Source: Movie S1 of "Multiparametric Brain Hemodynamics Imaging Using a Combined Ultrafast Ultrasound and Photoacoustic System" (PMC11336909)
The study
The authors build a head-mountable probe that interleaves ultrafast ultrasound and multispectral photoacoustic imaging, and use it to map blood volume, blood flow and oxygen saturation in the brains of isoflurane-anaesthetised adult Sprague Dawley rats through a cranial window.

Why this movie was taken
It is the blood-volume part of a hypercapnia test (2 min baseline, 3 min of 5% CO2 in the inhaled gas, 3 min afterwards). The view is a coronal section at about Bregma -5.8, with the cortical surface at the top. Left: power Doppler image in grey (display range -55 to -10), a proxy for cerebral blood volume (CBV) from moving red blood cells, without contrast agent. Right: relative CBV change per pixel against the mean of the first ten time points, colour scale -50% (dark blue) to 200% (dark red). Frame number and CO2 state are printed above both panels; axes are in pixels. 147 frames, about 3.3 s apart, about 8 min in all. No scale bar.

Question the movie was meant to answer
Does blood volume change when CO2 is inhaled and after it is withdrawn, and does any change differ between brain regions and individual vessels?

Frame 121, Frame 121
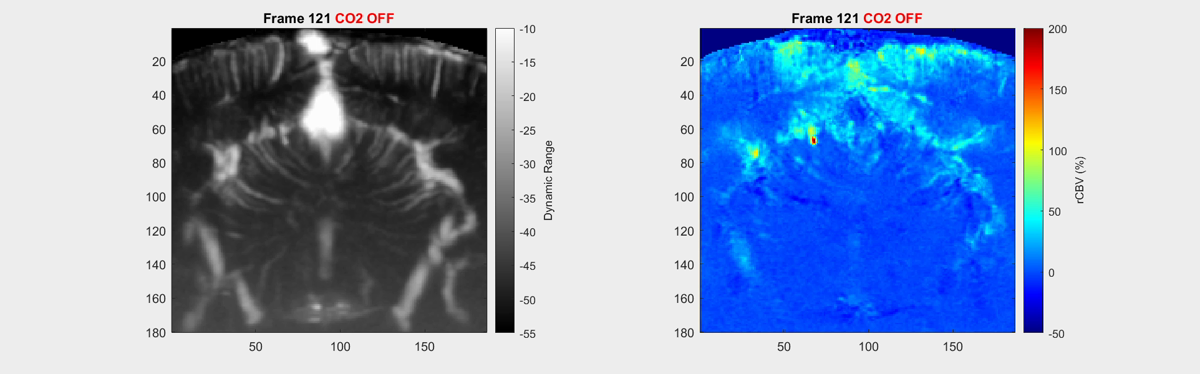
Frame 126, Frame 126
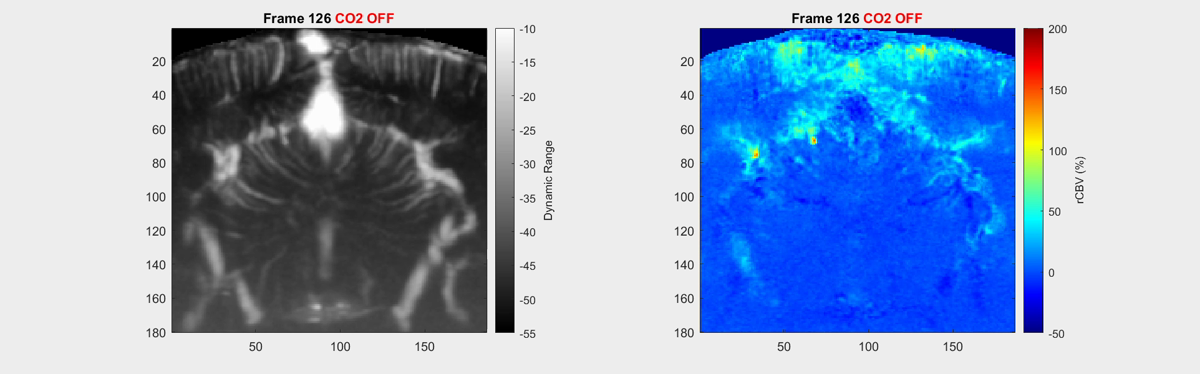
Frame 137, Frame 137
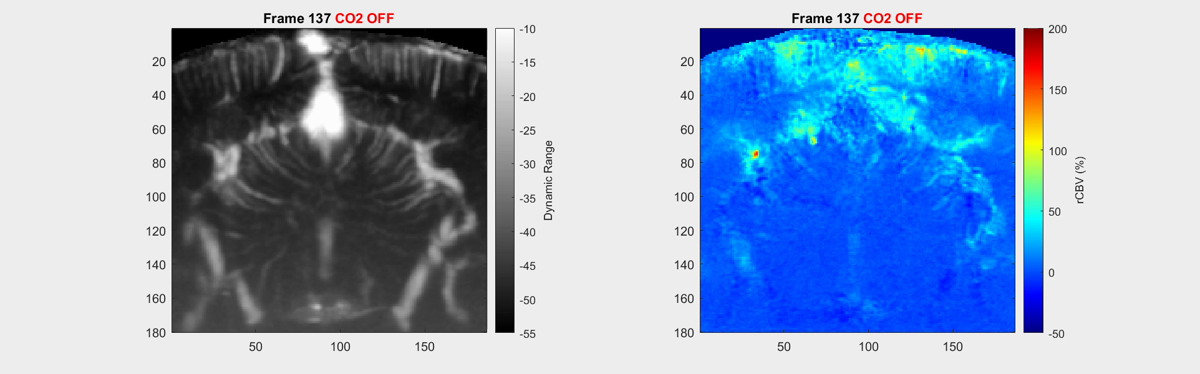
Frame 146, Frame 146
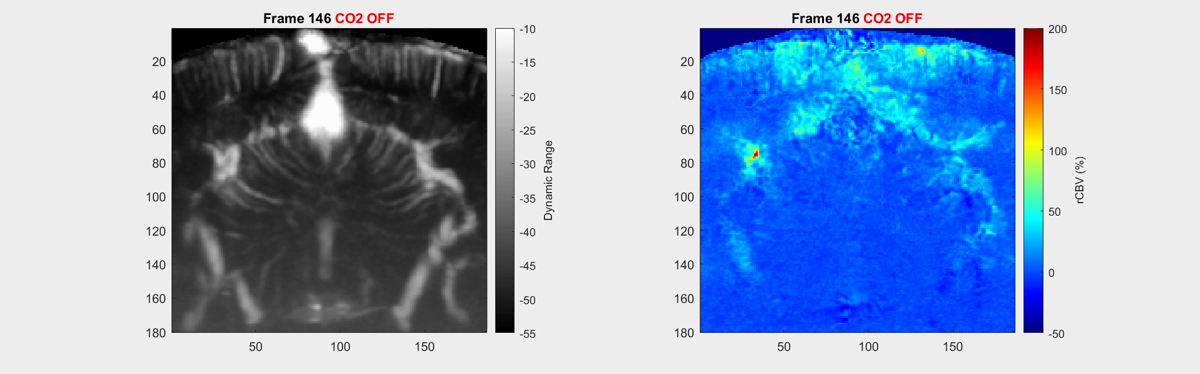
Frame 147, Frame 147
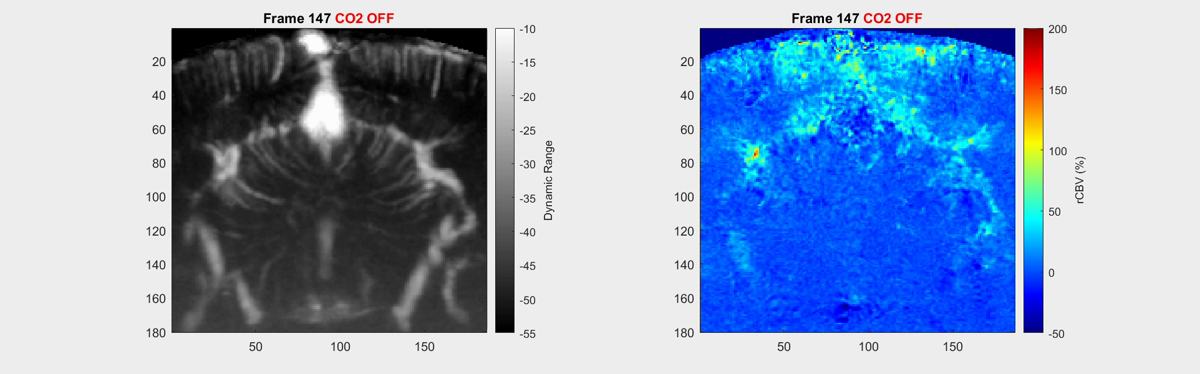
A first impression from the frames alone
The leftover blood volume has its own shape and is not a faded copy of the CO2 peak. Frames: at the peak (88-92) gains are largest in superficial cortex, strongest in the leading hemisphere. From about frame 105 the remaining gain becomes a tent: a medial cortical focus beside the midline stalk, with two limbs running down the collicular surface to the lateral midbrain vessels. Lateral cortex and deep colliculus return close to baseline. The tent holds nearly steady for about a minute or more, and the limbs follow the brain surface. Inference: a second, slower process is left when the arteriolar response ends, in pial or cisternal vessels and the bed around the midline veins. Candidates are slow venous or pial refilling, a lasting shift in tone, or a small change in surface position as intracranial volume changes. Leftover CO2 alone would be expected to leave a scaled-down peak map unless regions clear at different rates. Slow drift of the probe coupling could also favour surface structures.

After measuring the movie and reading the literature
Midline cortex stays blood-rich after CO2 stops
In one rat, in one run, blood volume fell within about a minute after extra CO2 was withdrawn, but it settled on an uneven new level that stayed higher in the midline cortex and a roof-like band over the midbrain than in the side cortex; why is unknown.

This is one rat and one run, with no CO2-free control, repeat, blood gas or pressure record. What follows is a description, with the cause untested.

When CO2 was withdrawn, blood volume did not fade evenly. The late map (frames 120-143) correlates 0.80 with the CO2 peak, whereas its own two halves correlate 0.975. The peak map still explains 63% of it, so the tent is a partial departure from a faded copy. Splitting superficial cortex into strips, late gain is 25-43% in 14 of 14 medial strips and 12-21% in 11 of 11 lateral ones. The band over the colliculus keeps about half of its peak gain and the left lateral midbrain nearly all, while the colliculus keeps little. The first reader was right, with one correction: superficial dorsomedial cortex belongs to the pattern, and most affected pixels are dim tissue rather than surface vessels.

Artefacts explain little. Removing clipped pixels changes nothing, the grey panel agrees (r=0.99), the collicular surface moves by at most 0.06 pixel, and the pre-CO2 drift map is nearly unrelated to the late map (0.09). A two-minute baseline cannot exclude slower drift.

Tissue regions drop together (half-fall at frames 99-102) and then hold separate plateaux for about two minutes. That looks like a new resting level, not slow emptying. At matched mean level on the rise, the map looks more like the peak than the tent, so uniform leftover CO2 is a poor sole cause.

The flow movie gives mixed support for raised perfusion. Venular speed stays up 51-64% medially and 12-19% laterally. Arteriolar speed keeps at least 0.64 of its peak rise in 14 of 14 medial strips, and less in 10 of 11 lateral strips. But its late rise in percent overlaps (31-38% medial, 19-39% lateral); the retention contrast partly reflects a larger lateral peak. So raised medial flow is seen; selective arteriolar persistence is not shown. Over the colliculus and lateral midbrain, volume is up with speed near baseline, while within the colliculus speed is up with volume near baseline. Oxygen saturation shows a broad residual without the tent. Pial or venous refilling remains possible for the limbs.

The paper plots the incomplete recovery in two medial regions (Fig. 4g, h). Its whole-section change maps, Figs. 4f and 5b, are during CO2, and the text read does not comment. Incomplete recovery as an idea is known. What is left as new is the shape of the residue. A sham run, repeat challenges, longer recovery, and EEG with end-tidal CO2 would decide whether CO2 causes it.

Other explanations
1) Slow venous/pial/cisternal refilling (first reader). For: limbs and lateral midbrain hold volume with near-baseline speed; the sinus returns slowly from -33% to +14%; late venular speed is the most medially biased signal. Against: most tent pixels are dim tissue; arteriolar speed is also raised in medial cortex. About 15% for the whole tent, 40% for the limbs.
2) Residual CO2 with unequal regional sensitivity. For: speed is still raised nearly everywhere, including lateral cortex and colliculus; SO2 residual is broad. Against: at matched mean gain on the rise (frames 44-45) the map resembles the peak (0.73) more than the late map (0.64); the early-responding colliculus keeps little volume; about 2 min plateau without decay. About 22% as sole cause, likely contributor.
3) Surface displacement: collicular windows move at most 0.06 px (right cortex up to 0.14 px at peak, 0.06-0.08 late); a 0.3 px control was under-recovered (0.14-0.27), so true shifts may be up to about twice as large; gradients explain 0.06-5% of late log-gain. About 3%.
4) Coupling/gain/baseline drift: deep tissue -2%, lateral superficial cortex low, baseline-drift map r=0.09 with late. About 5%; pre/late maps correlate 0.33 unsmoothed, and 2 min of baseline cannot exclude a slow state drift unrelated to CO2.
5) Side-lobes of the midline vein: the vein falls at peak while limbs rise 50-59%. About 20%, for the stalk focus only.
6) Colour saturation: unclipped pixels unchanged; grey panel agrees, r=0.99, although both panels derive from the same data. Grey-panel retention contrast is smaller (0.36 against 0.22, log units).

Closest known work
Nearest: PMC11336909 (source, opened): same run; residual plotted in two medial ROIs. Left as new: the whole-section shape, the lateral/collicular contrast, and the in-step fall to unequal plateaux.
PMC10310960 (passages opened): human BOLD; treats the return from hypercapnia as a regional measure and discusses vessels not returning to baseline before the next challenge. Same idea; differs in species and signal, and in the passages read has no such map.
PMC11369082 (passages opened): mouse fUS and two-photon, 10 s of 20% CO2, onsets; no post-CO2 residual in the passages read.
PMC10461175 (passages opened): rat CBV by magnetic particle imaging, 5 min blocks, about 3 mm resolution, drift regressed out.
PMC5988288 (passages opened): rat regional CBV awake, CO2, isoflurane; recovery not described in the passages read.
PMC11116703 (passages opened): retrosplenial activity depends on isoflurane state in mice; only an analogy for a possible cause.
Nine searches showed no matching post-CO2 map by title or abstract; this is not proof of absence.

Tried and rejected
Clipping, grey-panel check, registration with imposed-shift control, gradient regression, baseline-drift regression, matched-level rise map, clearance-rate differences (half-fall times), vein side-lobes. The earlier reading that medial arterioles selectively stay near peak while lateral ones recover was narrowed after the block and saturation test: absolute late arteriolar-speed gains overlap. The grey panel was used for pattern only (slope about 0.47-0.49 and a peak offset near -1.5 dB against rCBV; a per-frame-normalised 20log display is an inference). SO2 did not reproduce the tent.

